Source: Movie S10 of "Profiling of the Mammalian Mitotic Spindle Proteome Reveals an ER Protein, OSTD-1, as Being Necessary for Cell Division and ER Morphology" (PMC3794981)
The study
The authors took proteins found in the mammalian (CHO cell) mitotic spindle, identified their C. elegans orthologs and tested them by feeding RNAi in worm embryos. One gene, ostd-1, was chosen for closer study. It is the ortholog of RPN2/ribophorin II, a transmembrane protein of the endoplasmic reticulum (ER) that belongs to the OST complex, which carries out N-linked glycosylation.

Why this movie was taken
It is part of a set following the ER in early embryos with and without OSTD-1. This is an early C. elegans embryo of strain WH327, expressing the ER marker SP12-GFP (shown in grey, brighter where there is more marker), from a worm fed ostd-1 RNAi bacteria for 48 h. The control is in a separate movie. Single panel, spinning disk confocal, embryo mounted in Shelton's Growth Media on an agar pad. Images were taken every 10 s; the series is cropped, with 129 frames and no printed clock or scale bar. Embryo orientation is not labelled.

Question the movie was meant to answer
In an embryo depleted of OSTD-1, how are the ER marker and the nuclei arranged, and how does this change over time?

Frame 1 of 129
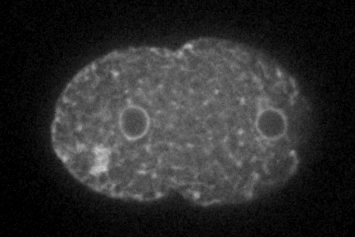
This is a one-cell C. elegans embryo before its first mitosis, with two pronuclei still far apart. SP12, a signal peptidase subunit in the ER membrane, marks the ER and the nuclear envelope continuous with it, so each pronucleus appears as a closed bright rim around a marker-free interior. The paired shallow indentations, with no membrane crossing between them, fit the pseudocleavage furrow, a transient product of cortical actomyosin contraction during polarization. Cytokinesis is less likely, because the nuclei are round and intact and no ER gathers around spindle poles. The pronucleus pressed close to one pole is probably paternal, making that end posterior; the other would then be the maternal pronucleus, already away from the anterior cortex.

Normally, microtubules from the sperm-derived centrosomes bring the pronuclei together, and the ER changes from a dispersed network to thicker sheets and spindle-associated membrane at mitosis. The experiment asks whether this organization and nuclear positioning survive loss of OSTD-1, an OST subunit.

At this moment the ER is mostly fine and dispersed, with small foci and brighter stretches at the cortex. One large, dense patch lies in the presumed anterior. It may be an abnormal membrane cluster caused by depletion, but one frame without the control cannot establish that.

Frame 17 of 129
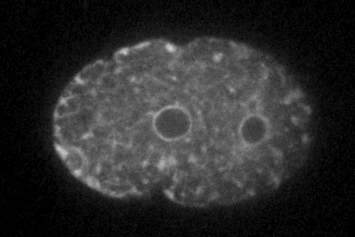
The pronuclei are now migrating toward each other, so the microtubule-based machinery that brings them together still works at least this far after ostd-1 RNAi. The presumed maternal pronucleus moves slowly at first, then speeds up toward the posterior, while the paternal one drifts more slowly off its cortex. This fits known migration, in which dynein pulls the maternal pronucleus along astral microtubules once they reach it. The maternal pronucleus also swells inside an unbroken SP12 rim, consistent with nuclear import and envelope growth fed by the ER. The paternal profile narrows and partly recovers, probably because it shifts through the focal plane.

The pseudocleavage furrow has deepened on one side, and the anterior cortex now ruffles with ER-lined folds, as expected of anterior actomyosin contraction. The dense anterior ER patch fades from this plane within about 40 s, so it either dispersed or moved out of focus. ER now clumps along the cortex, and a small ER-bounded ring of uncertain identity lies beneath the anterior cortex.

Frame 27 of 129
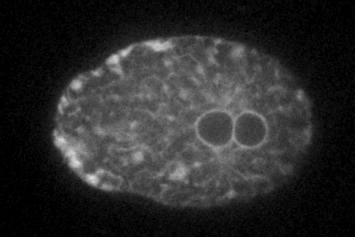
The pronuclei have met in the posterior half, so capture and transport work after ostd-1 RNAi. The maternal pronucleus covers most of the distance in the first 50 s or so while the paternal one shifts only slightly. They then press together, flattening where they touch, and the pair has not yet begun moving back to the centre. Both SP12 rims stay closed, so the envelopes are intact, and the paternal pronucleus has grown to nearly match its partner.

ER strands now radiate from two sites flanking the junction. These probably mark the centrosomes, with ER aligned along astral microtubules. Their axis lies across the embryo, so centration and rotation would normally follow.

The pseudocleavage furrow relaxes after the meeting and the anterior cortex smooths, consistent with falling actomyosin contractility. Cortical ER thickens into coarser anterior clumps; ER also clusters before mitosis in normal embryos, so this alone does not show a defect. The small anterior ring loses its outline, which argues against a stable nucleus.

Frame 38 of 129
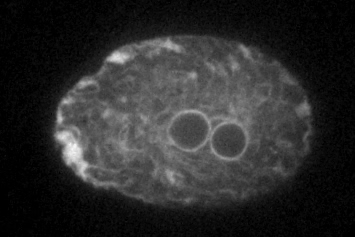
The joined pronuclei are now centring and have begun to rotate, so the forces that position the nucleus-centrosome complex still act after ostd-1 RNAi. Over about 110 s the pair moves steadily toward the anterior, though it is still posterior of the middle. Its axis first tilts, with the paternal pronucleus swinging to one side, then partly swings back. The two ER-rich foci move in the same sense, one toward the anterior beneath the maternal pronucleus, the other toward the posterior. In other embryos, dynein pulling on astral microtubules drives this turn, which aligns the future spindle with the long axis.

Both pronuclei enlarge and round up inside unbroken SP12 rims, so envelope breakdown has not begun.

Deep in the cytoplasm, ER clumps give way to finer strands, many curving along the asters, while anterior cortical clumps merge into fewer, larger patches. That probably reflects redistribution of membrane before mitosis; whether the large patches reflect OSTD-1 loss needs the control.

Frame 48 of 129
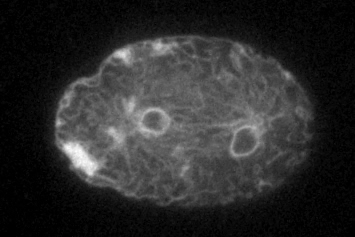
The two pronuclei come apart before building a shared spindle, a striking departure from normal development, where both sets of chromosomes join one spindle. A gap opens between them within 10 s of touching and widens by 20 s, the maternal one displaced further, anteriorly; both then drift more slowly toward opposite poles, so that their centres, about 15% of the embryo's length apart at first, end about 35% apart. They are unlikely to be daughter nuclei after anaphase: cortical ER landmarks persist across the change, the paternal rim initially keeps its size, and no metaphase spindle or cleavage furrow appears. The abrupt early shrinkage of the hazy maternal profile is more likely drift out of focus than real loss of volume.

Each pronucleus was probably dragged by the centrosome on its side, since strands of ER converge beside each one. In other embryos, losing the cortical protein EFA-6 lets centrosomes move too far apart toward the cortex early in mitosis [PMC8956289]; excess pulling of that kind, weak coupling between the pronuclei, or both could act here. The maternal envelope draws to a point toward its pole. The paternal one shrinks to roughly half its profile area and dents on the side facing its aster, suggesting force from that centrosome, though both SP12 rims persist.

ER now condenses around the poles, as expected on entering mitosis, while the anterior cortical patch compacts rather than dispersing. Linking either abnormality to OSTD-1 loss needs the control.

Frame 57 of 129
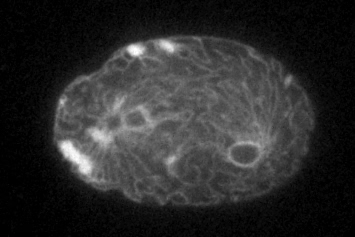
The posterior aster is now rocking across the embryo, a sign of strong cortical pulling. The paternal pronucleus rides beside it, drifting to one flank with small reversals, then swinging about a seventh of the embryo's length the other way in the last 20 s. ER strands sweep behind in a curved fan, probably along astral microtubules bent by the movement. In other embryos, dynein anchored by GPR-1/2 and LIN-5 drives such rocking, mainly in anaphase, so the cell has probably entered mitosis with its pronuclei still apart.

The maternal pronucleus shrinks and turns angular, trailing ER strands toward the middle, probably as its membrane is drawn out by microtubules, though focal drift blurs part of the sequence. The gap between two ER clumps at its anterior side is probably the centrosome. The paternal rim stays smooth and closed. Neither rim shows whether its envelope is permeable: worm mitosis is semi-open, the nuclear envelope breaks down only partially during spindle assembly, and pores and lamina are fully removed only in early anaphase [PMC8956289].

Anterior cortical ER patches persist and compact; no cleavage furrow has formed.

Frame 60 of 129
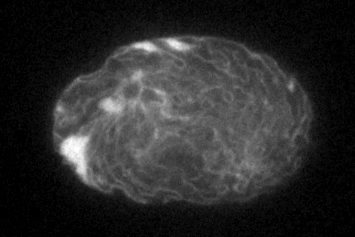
Both asters now swing in the same rotational sense, turning the cell's contents together rather than rocking the posterior aster alone. The anterior centrosome crosses toward one flank, moving fastest in the last 10 s, while the posterior aster moves toward the opposite flank and inward. Between them, ER strands bend into arcs, a mid-cell ER clump is carried along, and cortical patches creep the same way. Cortical dynein pulling on astral microtubules probably drives this, dragging cytoplasm; some rolling of the whole embryo cannot be excluded.

A small ER-bounded gap briefly appears beside the paternal pronucleus, matching the anterior one and supporting their identity as centrosomes. Each pronucleus thus stays with its own pole, with no shared spindle visible.

The maternal SP12 rim thins and opens into trailing strands, fitting continued envelope breakdown. The paternal rim is closed until 10 s before this frame, so its sudden absence more likely means it left focus. The large anterior cortical ER patch is drawn inward into a wedge.

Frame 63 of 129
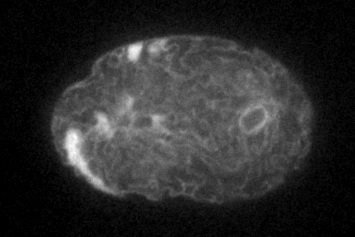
The asters have reversed their swing, which points to back-and-forth rocking rather than continuous rotation and makes whole-embryo rolling less likely. The anterior centrosome barely moves at first, then turns back toward the long axis over the last 20 s. The posterior aster crosses quickly toward the opposite flank in the first 20 s, then slows. ER strands bend into long arcs between the poles before losing alignment, and the flank ER patches move back anteriorly, probably carried by cytoplasmic flow. In normal embryos, dynein pulling alternately from opposite cortical sides reverses the asters like this.

The paternal pronucleus returns beside its aster with a smooth, closed SP12 rim, confirming that it had left focus. The maternal membrane still bounds a smaller pocket, with a dense cap, beside the anterior centrosome. The two therefore differ in size and shape within one cytoplasm, perhaps because their asters pull on them unequally. Whether they differ in breakdown cannot be told from SP12, which stays around chromosomes through much of worm mitosis.

The wedge of anterior ER spreads back along the cortex, so its inward pull was temporary. No cleavage furrow has formed.

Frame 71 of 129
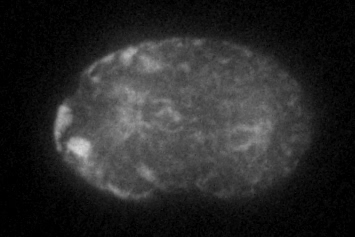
The asters' rocking dies down and the cell seems to be entering late mitosis, with each genome still beside its own centrosome. The posterior aster and its pronucleus swing toward one flank for 20 s, return within the next 10–20 s, then stay almost on the long axis. The ER-bounded gap at the posterior centrosome is round at 30 s and has flattened across that axis by 60 s; the anterior gap narrows in the same direction by 10 s before this frame. In normal embryos, cortical pulling spreads pericentriolar material this way as cells exit mitosis [PMC5829501], so these slots probably report mitotic exit.

The paternal SP12 profile is closed at 40 s, then narrows and no longer closes clearly on its inner side, so its envelope may now be opening. The maternal pocket loses its dense cap and rounds up, so its membrane had not fallen apart.

A notch at mid-cell on one flank sharpens from about 40 s, persists and widens, possibly an early one-sided cleavage furrow; earlier ruffling there makes this tentative. ER around the anterior centrosome forms two dense lobes until the focus softens abruptly in the last 10 s, so their spread into a haze is not a real dispersal. Anterior cortical ER persists.

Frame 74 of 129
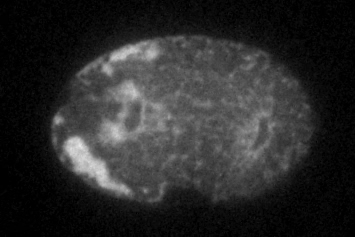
Both centrosomes now appear flattened across the long axis, supporting the reading that the cell is leaving mitosis. ER encloses a marker-poor slot at each pole, the anterior one flanked by two dense lobes and the posterior one gently curved, about half the embryo's length apart. In normal embryos, cortical pulling flattens and fragments the pericentriolar material at this stage. The asters no longer swing appreciably.

The flank notch persists and becomes a broad, deeper indentation, strengthening the case for a one-sided cleavage furrow. The opposite flank stays smooth, and no membrane crosses the cell. Signals from the asters and any midzone probably activate RhoA and actomyosin there, but neither is labelled.

Anterior cortical ER appears as one long patch along the flank. That change, and loss of the clear maternal and paternal pockets, coincides with an abrupt focal shift in the last 10 s, so neither membrane fusion nor envelope breakdown can be inferred.

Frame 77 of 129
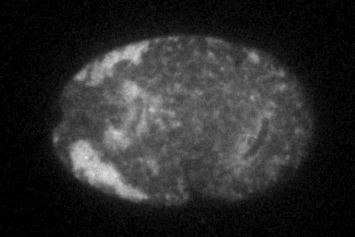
The cell is now drawing its cortex inward at the one-sided notch, which favours a cleavage furrow over passive ruffling. The broad indentation narrows to a cleft as its lips approach, mainly in the first 20 s. The anterior lip moves furthest, and the tail of the ER patch on that flank extends toward the cleft, probably carried by actomyosin-driven cortical flow. The opposite flank remains smooth, so ingression is still asymmetric, and no membrane divides the cell. In normal embryos, too, the first furrow often ingresses unevenly.

Both centrosomes flatten further. The anterior ER-bounded slot closes to a slit between two ER sheets by 20 s, while the posterior slot lengthens, curves and tilts. This fits pericentriolar material being stretched and dispersed at mitotic exit, although focal drift could contribute to the anterior narrowing.

Cortical ER patches broaden on both anterior flanks instead of dispersing, so the clustering persists into apparent cytokinesis. No closed SP12 rim yet shows a re-formed nucleus.

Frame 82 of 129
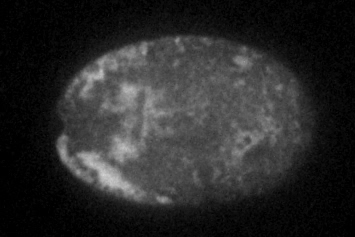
Nuclear envelope may be starting to re-form beside the posterior centrosome, consistent with mitotic exit. A small SP12-bounded ring appears on the inner side of that centrosome by 30 s, and a second, smaller cavity adjoins it by 40–50 s. Together they are far smaller than the earlier paternal pronucleus, so they could enclose a little chromatin, but ER loops around cytoplasm are also possible without a DNA marker. The anterior ER cluster shows similar tiny gaps, but only briefly.

The anterior centrosome is stretched into a long, straight slot between ER sheets. Its reappearance means the narrowing I reported earlier was at least partly focal drift.

The one-sided furrow is clearest at 20 s, when an ER-poor wedge runs inward from the cleft. Its fading afterwards accompanies a focal shift, so regression cannot be inferred; no membrane is seen crossing the cell. The anterior pole also carries a shallow cleft of its own, about 3% of the embryo's length deep, probably from cortical contraction away from the furrow. Anterior cortical ER breaks into layers and fragments in the last 20 s, probably also reflecting the new plane, yet the clustering persists.

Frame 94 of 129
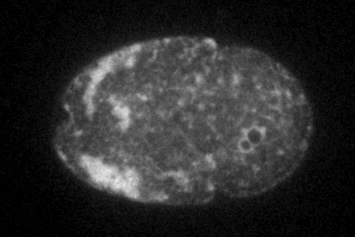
Nuclei are now re-forming at both poles, marking exit from mitosis. Beside the posterior centrosome, the two small adjoining SP12 compartments enlarge together inside one outline, with a thin partition that recurs through most of the interval, and appear as two unequal round rims pressed together in the last frame. Their growth over 120 s makes a passing ER loop unlikely. The clean separation into two circles coincides with a change of plane in the last 10 s.

Rings also form in the anterior ER cluster as the centrosomal slot fades. Two are glimpsed at 40 s, and two adjoining rims are clear from 70 to 90 s, one enlarging, so more than one nucleus is probably assembling there. Both have left view by the last 10–20 s without shrinking first, so I do not read them as lost.

ER membrane probably wraps separate chromatin masses, and nuclear import expands them. Chromosomes that never gathered on a shared spindle could be wrapped in groups, but chromatin is unlabelled, and paired lobes can also be transient at mitotic exit.

The furrow has become two-sided: the formerly smooth flank indents from about 60 s and is deeply notched by the end. It lies posterior of the middle, as in a normal asymmetric first division, though no continuous membrane yet crosses the cell. Dense cortical ER stays mainly anterior, so clustering persists as nuclei rebuild.

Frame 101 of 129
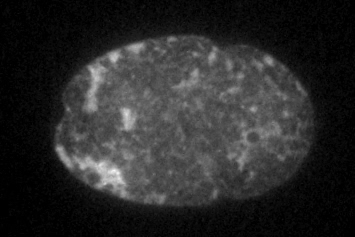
The posterior nucleus now looks like one elongated compartment. Within 10 s the two touching rims give way to a single SP12 outline along the same axis with no partition, and it keeps that shape for at least 20 s more. The change coincides with a new plane, so this section may simply pass through a neck joining two lobes. Because a partition recurred for about 100 s beforehand, two pressed nuclei, or their fusion, cannot be excluded. Its later reduction to a small round profile fits drift toward the nuclear edge better than true shrinkage.

Cytokinesis has not visibly advanced. ER-lined notches persist on both flanks but end broad and shallow, and no membrane crosses between them. The furrow may be stalling or relaxing, though a plane away from its deepest part would look similar.

The anterior ER remains in dense clusters. A round, marker-poor gap opens in the flank patch over the last 10–20 s; it could be a small nucleus or enclosed cytoplasm. No clear anterior nucleus lies in this plane.

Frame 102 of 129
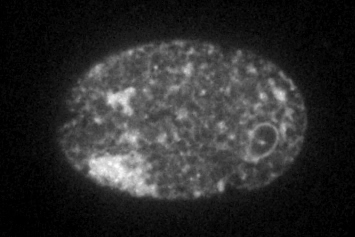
The posterior nucleus is intact and well expanded: a single oval SP12 rim now encloses a large marker-poor interior. Such a change within 10 s reflects a new focal plane rather than growth, and it supports my reading that the small round profile was only the nuclear edge. The envelope therefore seems to have resealed, with import probably swelling the nucleus. A small SP12 spot inside it may be a fold of envelope or trapped membrane. The rim has no partition here, which favours one nucleus, although a neighbouring lobe could lie outside this plane.

The anterior flank ER now appears as a broad, nearly solid mass, so the cluster probably extends in depth beneath the cortex. Its round gap is no longer visible, leaving its identity unresolved, and no anterior nucleus is in view.

One furrow notch remains clear, with ER at its lip, while the opposite one is barely visible. No membrane crosses the cell, but the plane change prevents me from calling this regression.

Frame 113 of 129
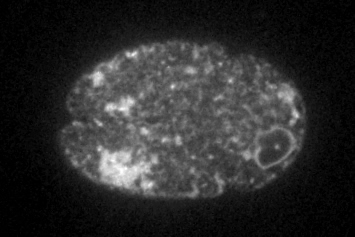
The posterior nucleus keeps growing and is now being carried toward the posterior cortex, as expected of an interphase nucleus importing protein and adding envelope from the ER. Its SP12 rim stays closed and changes gradually. Its profile enlarges by roughly 30%, mostly in the second half of the interval, while the gap to the posterior cortex about halves. It ends with dents and corners, perhaps from microtubule pulling or uneven envelope supply. The SP12 spot inside travels with it, which favours trapped membrane or an infolding over passing cytoplasm.

The flank notch I could barely see returns within about 40 s and persists, weakening my suggestion of a relaxing furrow. ER-lined folds also form beside the opposite notch, but no membrane crosses the cell in this plane, so cytokinesis may be stalled. The cleft at the anterior pole, already present as mitosis ended, persists at much the same depth, so cortical contraction away from the furrow is probably sustained rather than new.

The large anterior ER mass persists but becomes ragged and porous and draws partly off the cortex. Clustering therefore outlasts mitosis here. No anterior nucleus is visible in this plane.

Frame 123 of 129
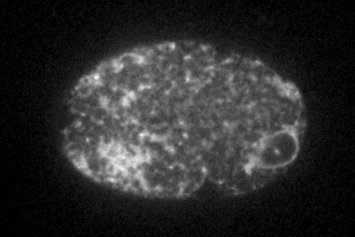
The posterior nucleus now sits against the cortex and its growth levels off: its profile peaks at about 40–50 s and then holds or falls slightly. Its dents smooth out and it becomes teardrop-shaped after about 50 s, tapering toward an ER clump on its inner side, then rounds again. Microtubules from a nearby centrosome may pull on that end while gathering ER, but neither is labelled. The SP12 rim stays closed and the internal spot remains, so there is no sign of renewed envelope breakdown.

The large anterior ER mass is loosening: it stays compact for about 60–80 s, then opens into a porous network in the last 20 s or so, while the rest of the ER stays equally sharp. Clustering is therefore partly reversible, even though it outlasted mitosis.

The anterior cleft persists and only becomes slightly shallower, so this contraction is long-lasting. One furrow notch becomes a clear cleft and the opposite notch persists, so the furrow is still holding. ER looks coarser anterior to it and finer posterior to it, but no continuous membrane is resolved between the notches, leaving completion of cytokinesis unproven. No anterior nucleus is visible in this plane.

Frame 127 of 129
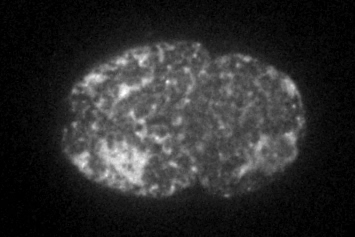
The ER is being drawn into strands and clumps in the anterior half while staying fine-grained in the posterior half. The boundary between these textures spans the two furrow notches, and a curved ER strand runs inward from one of them over the last 10–20 s. This strengthens the case that a furrow or new cell boundary separates two cytoplasms, perhaps at different cell-cycle stages, though no continuous membrane is resolved.

The dense anterior mass stays porous and then looks compact again only in the last 10 s, without growing. That is too brief to call a recovery, but the cluster clearly has not dissolved. Nearby, long arcs extend from a bright ER clump and small ER-bounded gaps appear; microtubules may be organizing these strands, but the gaps are too small and irregular to call a nucleus.

The posterior nucleus loses its clear interior gradually over 40 s as its profile shrinks and fills with SP12 haze. That fits a focal plane grazing the envelope better than envelope breakdown, although mitotic entry cannot be excluded. Its inner ER clump stretches into a streak toward the furrow.

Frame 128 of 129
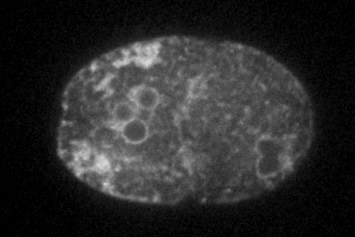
The anterior half contains several separate nuclei, so the maternal chromosomes probably were not packaged together at mitotic exit. At least three round, marker-poor compartments with smooth SP12 rims lie clustered there, with a fainter fourth beside them, joined by wedges of ER. They are too large and complete to have formed in 10 s: the plane has shifted abruptly, revealing them. They are probably the grown successors of the paired anterior rims glimpsed as mitosis ended. Chromosomes that never gathered on a shared spindle probably acquired envelopes in small groups, though DNA is unlabelled.

The posterior nucleus is again clear inside and pinched into two connected lobes, which favours one lobed nucleus and argues against the mitotic entry I left open.

An irregular, ER-rich line now runs across much of mid-cell toward the remaining notch. It may mark a new cell boundary, but it is broken and the opposite flank looks smooth in this plane, so completed cytokinesis remains unproven. Dense ER clusters persist on both anterior flanks, outside the group of nuclei.

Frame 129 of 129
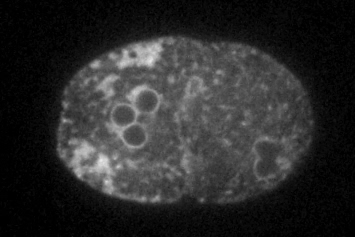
The anterior half ends the movie with three separate, intact nuclei, which strengthens the case that its chromosomes were enclosed in several groups after mitosis. Their SP12 rims are now smooth, closed and nearly equal in size, and the middle nucleus touches both neighbours without visible fusion. Their sharper outlines within 10 s reflect a better focal plane, not growth. The fainter fourth compartment has no clear rim here, so I would no longer count it as a nucleus.

The posterior nucleus keeps its two connected lobes, supporting one misshapen nucleus. ER still lines much of the mid-cell boundary toward the persistent notch, and the opposite flank is slightly indented again. Two cells are therefore likely, but without a plasma-membrane marker complete cytokinesis remains unproven.

Dense ER clusters persist on both anterior flanks, although SP12-marked membrane has rebuilt nuclear envelopes. The control embryo has no such clusters and a second ostd-1 RNAi embryo does, so the clustering probably follows OSTD-1 loss. Both of those embryos keep their pronuclei together on one spindle and end with one round nucleus in each half. The separated pronuclei and multiple nuclei are therefore either an occasional consequence of depletion or peculiar to this embryo.

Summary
This one-cell embryo positions its nuclei with microtubule forces while its ER reorganizes through mitosis, but the two genomes separate before sharing a spindle. The pronuclei migrate and meet by about 230 s, then centre and begin rotating by 370 s, so early transport works. From 380 s they come apart, reaching about 35% of the embryo's length by 470 s, each staying with its own centrosome. Pulling forces probably exceeded their coupling. The asters rock strongly at about 550–640 s. The maternal SP12 rim shrinks to a small pocket, while the larger paternal rim becomes unclear near 700 s. ER-lined centrosomal slots flatten at 680–760 s, suggesting mitotic exit, and a one-sided furrow deepens. Envelopes re-form at about 790–930 s: a two-lobed posterior compartment and at least two anterior rims. The furrow becomes two-sided by 930 s, and a separate cleft at the anterior pole persists from about 770 s to at least 1260 s. By 1280 s, three round nuclei lie in the anterior half and one bilobed nucleus in the posterior half, with an ER-lined boundary between them. Two cells are likely but unproven. Dense cortical ER, mainly anterior, persists from before mitosis to the end.

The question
In this embryo, ER-marker membrane surrounds the nuclei and centrosomes but also accumulates in dense, mainly anterior cortical clusters, which change shape without dispersing for good (frames 48–129; clear in 57, 77, 102 and 129). The pronuclei meet (frames 22–24), separate (frames 39–48), stay with opposite asters (frame 57) and are followed by several anterior nuclei (frames 89 and 129) and a bilobed posterior one (frame 129). The control embryo gathers ER around its poles and one shared spindle and shows no bright cortical clusters. A second ostd-1 RNAi embryo has anterior clusters like these, yet its pronuclei share a spindle and it ends with one nucleus in each half. Anterior clustering therefore probably follows OSTD-1 loss, although only one control and two depleted ER embryos were compared. Pronuclear separation, seen only here, cannot yet be attributed to it. Focal shifts hide stages of nuclear assembly and furrowing, and DNA, microtubules and plasma membrane are unlabelled.

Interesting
1. The maternal membrane shrinks and turns angular while the paternal rim stays larger and smooth (frames 57–63). Unequal aster pulling or unequal breakdown could explain it. SP12 cannot decide, because worm mitosis is semi-open and the envelope breaks down only partially during spindle assembly [PMC8956289]. I am confident of the shape difference, not of its cause. Lamin and nuclear-import reporters, imaged in z-stacks with and without dynein inhibition, would test this.

2. Two anterior rims form at mitotic exit (frames 86–91), and three similar nuclei appear when the plane shifts at the end (frames 128–129). Scattered maternal chromosomes may have been enclosed in groups. I am confident there are three compartments, but not of their contents. Histone and tubulin markers, with differently labelled parental chromosomes, would show which chromosomes each holds and whether they segregated.

3. Furrowing begins on one flank and becomes two-sided later, without a shared spindle visible (frames 67–94). One-sided ingression occurs in normal worm zygotes through anillin [PMC12013513], so the asymmetry need not be a defect. More notable is that separated asters may suffice to position the furrow. I am confident of the sequence in these planes, but weakly of the cause. Volumetric imaging of myosin, tubulin and plasma membrane, plus aster ablation, would test it.

